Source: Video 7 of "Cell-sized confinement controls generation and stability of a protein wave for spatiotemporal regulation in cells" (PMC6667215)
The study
The authors rebuild the bacterial Min system from purified E. coli proteins (MinD, MinE) and ATP inside cell-sized water-in-oil droplets covered with E. coli polar lipid extract. They ask how full confinement and added macromolecules affect where the proteins localise over time. There are no living cells in the movie.

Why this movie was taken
It is one of several tests of different macromolecular additives. Here the droplets contain E. coli cell extract made by sonication (16 mg/mL macromolecules), with an ATP-regenerating system (creatine phosphate and creatine kinase) because the extract can consume ATP. Green should be sfGFP-MinD and red MinE-mCherry (standard assay: 1 µM each, 2.5 mM ATP); the caption does not restate the colours. Single panel with several droplets, fluorescence microscopy. The printed clock runs from 00:00 to 05:00, apparently min:s; about 31 distinct frames suggests about 10 s per frame. The scale bar length is not stated for this movie.

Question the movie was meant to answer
How are MinD and MinE distributed between the droplet edge and interior when cell extract is present, and does this change over time?

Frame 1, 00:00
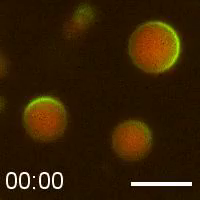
Each droplet is a cell-sized compartment whose E. coli lipid boundary stands in for the inner membrane. From other work, MinD that has bound ATP dimerises and inserts its amphipathic helix into the lipid, recruiting more MinD and also MinE. MinE then stimulates ATP hydrolysis, and MinD falls off and must exchange ADP for ATP before it can rebind. In living E. coli this cycle drives pole-to-pole oscillation, which keeps the division site at midcell. Here, sonicated extract adds the crowded, mixed macromolecules of cytoplasm while the creatine kinase system replenishes ATP, testing whether the two proteins still pattern the boundary.

At the start, the symmetry is already broken. MinD is concentrated on one arc of the boundary in the largest droplet and in a second droplet, and only weakly on one side of the smallest in-focus droplet. Most MinE-mCherry fills the interior, but MinE is also raised along the two bright MinD arcs, as expected if bound MinD recruits it; some spill-over of MinD signal could add to this. The arcs face different directions, so a shared external gradient is unlikely to set them; each droplet probably organises its own pattern. MinD can evidently bind lipid in the extract, but one frame cannot distinguish a travelling wave, a back-and-forth oscillation or a stationary cap.

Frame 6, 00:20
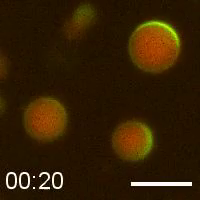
The MinD caps are dynamic, and the droplets run through their cycles out of step. In the largest droplet, MinD leaves the lower-right boundary while new MinD binds beyond the other end of the arc, past the top. The whole arc therefore travels around the edge while staying bright, which favours a travelling wave over a stationary cap there. From other work, MinE builds up at a wave's rear and drives MinD's ATP hydrolysis, while MinD joins cooperatively at the front (PMC3854456). Here a weaker MinE arc travels with the MinD arc and reaches about 10 degrees further back, so the rear is relatively rich in MinE, as that model expects.

In the second droplet, the MinD cap shrinks first at its left end and is almost gone by 00:20, leaving a faint, nearly even rim. MinD signal collected from the whole droplet falls by almost a fifth, while its centre gains only slightly. The wave therefore probably left the focal plane, since release into the interior alone should keep more signal in view. Meanwhile the smallest in-focus droplet gains MinD along its right edge. Opposite changes in neighbouring droplets argue against bleaching or general ATP loss, and support independent cycles.

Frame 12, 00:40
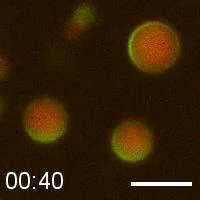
MinD now circulates along the boundary in two droplets, in opposite directions. In the largest, its arc moves from the upper right over the top to the left side; in the smallest in-focus droplet, it moves from the right edge through the bottom to the lower left. In both, MinD binds ahead while leaving behind, strengthening the travelling-wave reading. The opposite directions argue against shared flow or a fixed handedness; each droplet probably kept whichever direction broke its symmetry. Each arc covers a little over a quarter of the circumference in 20 s, although one such stretch does not establish the lap time.

The largest droplet's arc loses about a third of its peak MinD signal on the way, perhaps because less MinD binds or the wave tilts out of focus. In the second droplet, a MinD haze favours the lower right at 00:30 before a soft cap forms at the bottom by 00:40. Its MinD was not inactivated, and this order suggests a wave sliding back toward the focal plane rather than a top-to-bottom switch. MinE remains most abundant in the interiors, with a weaker membrane signal accompanying the MinD arcs.

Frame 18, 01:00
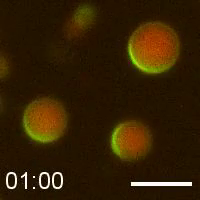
All three in-focus droplets now carry MinD as a crescent travelling along the boundary. In the largest, MinD leaves the top and binds onward from the left side to the bottom, keeping its direction. In the smallest, MinD leaves the bottom and gathers on the left, circulating the opposite way. The second droplet's cap proves mobile too: MinD extends up the left side while thinning at the lower right, and a MinD haze grows over its interior. A wave sliding across membrane near the focal plane would produce both, and fits better than an oscillation in place.

The largest droplet's MinD arc brightens again while its interior loses a little under a tenth of its MinD signal. Recruitment from a limited soluble pool could contribute, but the signal from the whole droplet rises at the same time, so much of the gain is probably a tilted wave returning to focus. The crescents of the largest and smallest droplets advance about a sixth of a turn in 20 s, slower than in the previous 20 s; uneven apparent speed is also expected of a tilted path. MinE remains mainly interior, but a weaker MinE arc moves with each MinD crescent.

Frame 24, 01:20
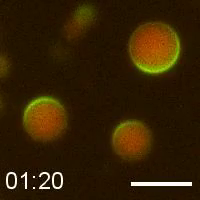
The MinD crescents keep circulating, and the largest droplet has now covered about four-fifths of a lap. Its MinD leaves the left boundary while binding from the bottom up the right side, bringing the crescent close to where it began. That implies about 90-100 s per lap. The crescent stays bright through this stretch, so MinD is evidently still being recharged with ATP for rebinding, probably helped by creatine kinase.

In the second droplet, MinD spreads along the left side as a dimmer rim at 01:10, then concentrates into a sharp cap over the top as the bottom clears. This continuous route favours a wave over a bottom-to-top switch, and its direction matches the smallest droplet's and opposes the largest's. When the rim is dim, the MinD haze over the interior is at its strongest so far and the whole droplet's signal does not fall. That points to a tilted wave crossing membrane above or below the imaged rim rather than to weaker binding.

The smallest droplet's MinD creeps toward the upper left and fades, so either less MinD is bound in this plane or the wave is leaving it. MinE is most abundant inside, with extra MinE still accompanying the membrane crescents.

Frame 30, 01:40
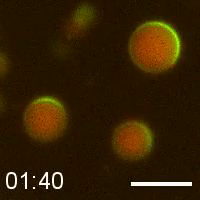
The MinD waves have now been right around their droplets, so the cycle of binding, release and recharging repeats. In the largest droplet, MinD clears from the bottom and binds up the right side and over the top, back to about where the crescent sat at 00:10. The smallest droplet's MinD crosses the top as a dim haze and regathers on the right edge, near its position at 00:10-00:20. Both laps therefore take about 90 s, despite opposite directions and different sizes. In similar droplets without extract, wave speed scales with diameter and the period does not depend on it (PMC13116265), so shared protein kinetics probably set this tempo.

The smallest droplet's earlier fading was thus not the wave dying. In the second droplet, MinD leaves the left side while staying bound over the top toward the upper right, so its cap shortens as it advances.

By 01:40 the largest crescent ends abruptly at its rear and tapers at its front. The accompanying MinE signal extends about 20 degrees beyond MinD at that rear. This fits cooperative MinD binding ahead and MinE-driven release behind, although the images do not measure hydrolysis.

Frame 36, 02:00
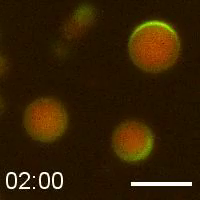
The second droplet's MinD cap collapses at the same stage as on its previous lap, so the loss is part of a repeating cycle rather than a failure of the reaction. MinD leaves the top within about 10 s, and a weak haze spreads over the right half of the droplet, then shifts toward the lower right and bottom by 02:00. The same sequence began near 00:20. The haze carries the pattern around through the right side, so the wave probably runs on a tilted path and passes above or below the focal plane. The whole droplet's MinD signal also falls, which a burst of release into the interior would not by itself explain.

In the largest droplet, MinD clears the right side and binds toward the upper left. In the smallest, it moves from the right toward the bottom and brightens. Both keep their opposite directions. All three droplets now match their positions at about 00:25-00:30, confirming a lap near 90 s. MinE remains mostly interior, with its weaker membrane arc still following MinD in the largest droplet.

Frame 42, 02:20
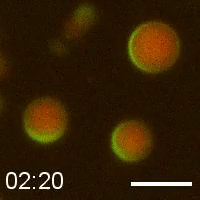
The second droplet's MinD rebinds at the bottom, as it did after its previous collapse. Its diffuse haze condenses into a weak band by 02:10 and a bright cap by 02:20, while the opposite side of the droplet loses MinD signal. This fits either recruitment from solution or a wave sliding from the membrane above or below into the imaged plane. The broad, soft-edged band and the rise in signal from the whole droplet favour the tilted path.

In the largest droplet, MinD leaves the upper right by 02:10 and the top by 02:20, while binding extends down the left side. The crescent dims in about the same place as last lap. A recurring, place-specific dimming suggests a tilted wave path more than declining ATP, which should weaken MinD binding everywhere.

The smallest droplet's MinD passes from lower right through the bottom to the left and stays bright. Both keep their opposite directions, and all three sit about 90 s behind matching earlier positions. MinE is most abundant in the interiors, but its membrane signal rises and falls with the MinD crescents and tends to reach further back.

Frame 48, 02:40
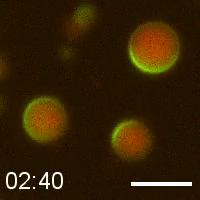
The second droplet's wave advances unevenly through the imaged plane. Its MinD cap stays at the bottom until 02:30, then within 10 s MinD leaves there and appears as a dim rim up the left side and over the top, with haze across the lower left. The same dim stage occurred at 01:10, so it recurs after about 90 s. It also falls about half a lap from the collapses at the right side. A wave on a tilted path should leave the imaged rim twice per lap, at opposite sides, so this spacing supports tilt. The whole droplet's MinD signal is highest during the dim stage, so MinD has not simply become scarce on the membrane.

In the largest droplet, MinD clears the left side and binds through the bottom to the lower right, brightening as the interior loses slightly. As at 01:00, signal from the whole droplet rises too, so a tilted wave returning to focus explains more of the gain than depletion of a soluble pool. The smallest droplet's MinD leaves the bottom and moves to the upper left, still bright. Directions are unchanged, and MinE remains mainly interior with a weaker arc under the MinD crescents.

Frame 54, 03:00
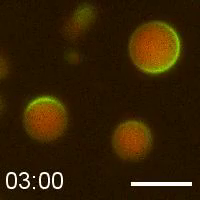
The second droplet's wave gathers itself again after its dim stage. Within 10 s MinD concentrates into a bright cap from the upper left over the top while the haze across the lower left clears. By 03:00 the cap is centred on the top and MinD is leaving the left side. The same sharpening occurred at 01:20, so the dim stage is a regular part of each lap, most simply a tilted wave returning to the focal plane.

The smallest droplet does the opposite: its MinD thins over the top and leaves a faint, nearly even rim, slightly stronger at the upper right, as on its last lap. Fading here while a neighbour brightens argues against falling ATP. In the largest droplet, MinD clears the lower left and binds up the right side, spanning about half the boundary. Its interior MinD signal rises by about a quarter at the same time, so the crescent probably looks long because the wave is crossing tilted membrane; release lagging behind binding could add to it. Laps stay near 90 s. MinE is mostly interior, and the MinE arc extends further back than MinD in the largest droplet.

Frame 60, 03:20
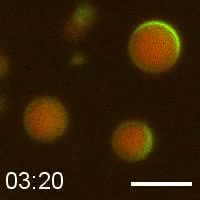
In the largest droplet, the MinD crescent shortens again. The arc that covered about half the boundary loses MinD along the bottom, then the lower right, while binding continues over the top toward the upper left. Haze over the interior fades as this happens, so the wave is probably coming back into the imaged plane as well as releasing MinD behind. By 03:20 the crescent is shorter, brighter and ends sharply on the right, with a tapered front, much as at 01:40. The recurring abrupt rear fits rapid MinE-stimulated release. At 03:10 MinE signal extends about 30 degrees further back than MinD, which supports this, although hydrolysis itself is not seen.

The second droplet's MinD cap collapses for the third time: it is already weak at 03:10 and leaves a faint rim with some interior haze by 03:20. Earlier collapses near 00:20 and 01:50 put these losses about 90 s apart. Signal from the whole droplet falls too, so the wave leaving the focal plane explains the loss better than release into the interior. Meanwhile the smallest droplet regains MinD along its right edge as a broad, soft band, which fits a wave returning across tilted membrane. Rebinding this strong on a later lap suggests ATP is still sufficient.

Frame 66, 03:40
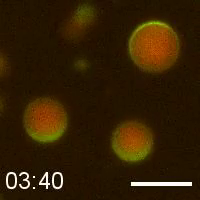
In the largest droplet, the MinD wave enters its dim stretch again. MinD leaves the right edge by 03:30 while the crescent over the top stays bright; by 03:40 the upper right has cleared and only a thinner, weaker crescent runs from the top down the left side. This is the third lap on which the wave dims there, after about 00:40 and 02:10-02:20. That recurrence, with less MinD signal from the whole droplet each time, supports a path that tilts out of the focal plane, although lower MinD density on the membrane remains possible.

The second droplet's MinD recovers from its third collapse: a haze at the lower right becomes a bottom cap within 10 s. It was between the matching stages of the last lap, the weak band at 02:10 and the bright cap at 02:20, so the lap remains close to 90 s and the reaction shows no sign of slowing. The smallest droplet's MinD moves from the right edge through the lower right to the bottom as a broad band, keeping its direction. MinE remains mainly interior, and its membrane signal weakens with MinD in the largest droplet's dim stretch.

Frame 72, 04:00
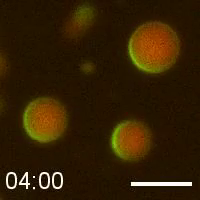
All three droplets have returned to about the arrangement they showed at 01:00, so their MinD waves have each made about two laps in 180 s. That again puts the lap near 90 s. Sharing this tempo despite opposite directions fits a period set mainly by binding, hydrolysis and ADP-ATP exchange rates.

In the largest droplet, MinD leaves the top by 03:50, leaving a weak crescent on the left, then binds strongly from there to the bottom by 04:00. The dimming is again confined to one stretch and reverses within about 10 s, unlike failing ATP.

In the second droplet, MinD spreads from the bottom toward the left before its rear clears, becoming a left-hand band while haze grows over the interior. This continuous passage makes the apparent jump at 02:40 look more like coarse sampling of a tilted wave than a burst of release. The smallest droplet's MinD moves from bottom to left and sharpens. MinE stays mainly interior, with a weaker membrane arc moving with MinD.

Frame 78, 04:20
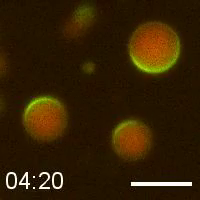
The MinD waves have now reached about the same arrangement as at 01:20, 180 s later, so the 90 s lap holds at a second stage of the cycle. In the largest droplet, MinD leaves the left boundary while binding through the bottom and up the right side, and the crescent lengthens and brightens. Haze over its interior grows as well, so the lengthening probably owes more to a wave crossing tilted membrane than to release falling behind binding.

In the second droplet, MinD moves continuously from the left to the upper left, then gathers into a sharp cap over the top as the lower half clears and the haze over the interior fades. That fits a tilted wave returning to focus, possibly with soluble MinD also rebinding.

The smallest droplet's MinD passes to the upper left and dims while its neighbours stay bright, again arguing against ATP loss. A round droplet has no long axis to fix two poles, yet in similar droplets standing waves can also occur, and the balance between MinD and MinE selects the mode (PMC9177070). The balance in these droplets therefore probably lies on the travelling-wave side. MinE remains mainly interior, with extra MinE along the crescents.

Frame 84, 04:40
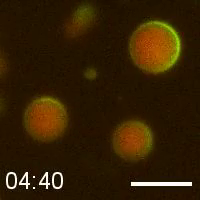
The second droplet's MinD cap collapses for the fourth time, about 90 s after the last. MinD shifts from the upper left to the top and stays bright at 04:30, then within 10 s falls to a weak rim from the top to the upper right. The smallest droplet's MinD is already down to a faint, nearly even rim at 04:30, then returns weakly on the right edge. Both repeat stages seen on earlier laps, so a tilted wave path still explains the losses better than a failing reaction.

In the largest droplet, MinD clears the lower left while binding up the right side and over the top. The leading part is thin and strongly MinD-labelled, but the bottom rear fades gradually and is relatively rich in MinE, which extends nearly 30 degrees beyond MinD. The same offset appeared at this stage of the previous lap, at 03:10, so it is probably MinE lingering on the membrane where MinD is released rather than chance blur. The abrupt rear stressed earlier is therefore not constant. Strong rebinding late in the movie suggests ATP remains sufficient.

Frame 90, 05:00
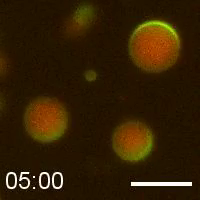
The MinD waves are still circulating when the movie ends, and all three droplets match their 02:00 arrangement, two 90 s laps earlier. In the largest droplet, MinD clears the bottom by 04:50 and then the right side, while binding extends over the top toward the upper left. Its rear is sharp again, and the MinE excess there has shrunk but not vanished.

In the second droplet, the faint rim becomes a haze favouring the right side, then a soft cap from lower right to bottom. This passage through the right supports a tilted, circulating wave over a top-to-bottom switch. The smallest droplet's MinD brightens from right to bottom, in the same direction.

Over five minutes and just over three laps, MinD cycles on and off the membrane in extract without visibly slowing, so ATP is evidently sufficient. MinE is mostly interior, but a smaller membrane fraction travels with the MinD crescents and trails them slightly. That is the arrangement expected if MinE drives release, although this movie does not test that role.

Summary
Each droplet encloses MinD, MinE and extract within an E. coli lipid boundary. From other work, ATP-bound MinD binds this lipid cooperatively, MinE stimulates ATP hydrolysis and release, and MinD must exchange ADP for ATP before rebinding. Here, MinD is already uneven at 00:00, so pattern onset is missed. By 00:40-01:00, MinD crescents circulate by gaining MinD ahead and losing it behind. The largest droplet's wave runs opposite to the other two, and no direction reverses. All three waves take about 90 s per lap, completing just over three by 05:00. MinE is most abundant inside, but a weaker MinE arc travels with each MinD crescent and reaches about 10 degrees further back. MinD signal repeatedly weakens at particular stages, such as 00:20, 01:50, 03:20 and 04:40 in the second droplet, then recovers. A wave path tilted through the focal plane explains this best. The unslowed rebinding shows that ATP remains sufficient; creatine kinase probably helps, though its need is not tested here.

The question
The movie answers clearly for MinD and partly for MinE. With extract present, MinD concentrates on one part of the droplet edge, with a weaker interior signal. That part moves around the boundary as a travelling wave. In the largest droplet it lies on the right at 00:00, bottom to right at 01:20, lower left to bottom at 02:40 and over the top at 03:40. MinE stays mainly inside throughout, but at the edge its signal is up to nearly twice as strong under the MinD crescent as on the opposite side, and it moves with the crescent. Spill-over of MinD signal could supply part of that, but not the MinE excess at the rear. Without a matching droplet lacking extract, the movie cannot show that extract causes this behaviour.

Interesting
1. All three droplets share a lap of about 90 s despite opposite directions. In similar droplets without extract the period does not depend on diameter (PMC13116265), so reaction and nucleotide-exchange rates probably set the tempo. The standard BSA assay typically gives only 1.5-2 laps in five minutes (PMC7842281), so these waves are fast. Extract components, unlabelled Min proteins within it, or a different effective MinE:MinD ratio could be responsible; these are guesses. Compare extract from a strain lacking the Min proteins, and vary the ratio.

2. Each droplet's wave dims or jumps at two roughly opposite places, about half a lap apart. In the second droplet, one dim stage (01:10, 02:40) coincides with the strongest interior haze and the other (00:20, 01:50, 03:20) with the weakest whole-droplet signal. A wave crossing one face of the droplet and then the other would do this. Persistence is well supported; tilt is probable. Fast three-dimensional imaging would distinguish tilt from real changes in MinD binding, and show whether lipid patches or droplet shape fix the axis.

3. MinE extends behind MinD at the rear in all three droplets, whichever way the wave runs. That fits MinE lingering on the membrane as MinD leaves, as models of Min waves on flat membranes predict (PMC3854456). I am moderately sure, because the two signals are read from a compressed overlay at 10 s intervals. Separate raw channels, faster imaging and MinE mutants that cannot bind membrane would test it. A limited soluble MinD pool is not well supported here: the interior usually brightens with the crescent, apart from small dips at 01:00 and 02:30.

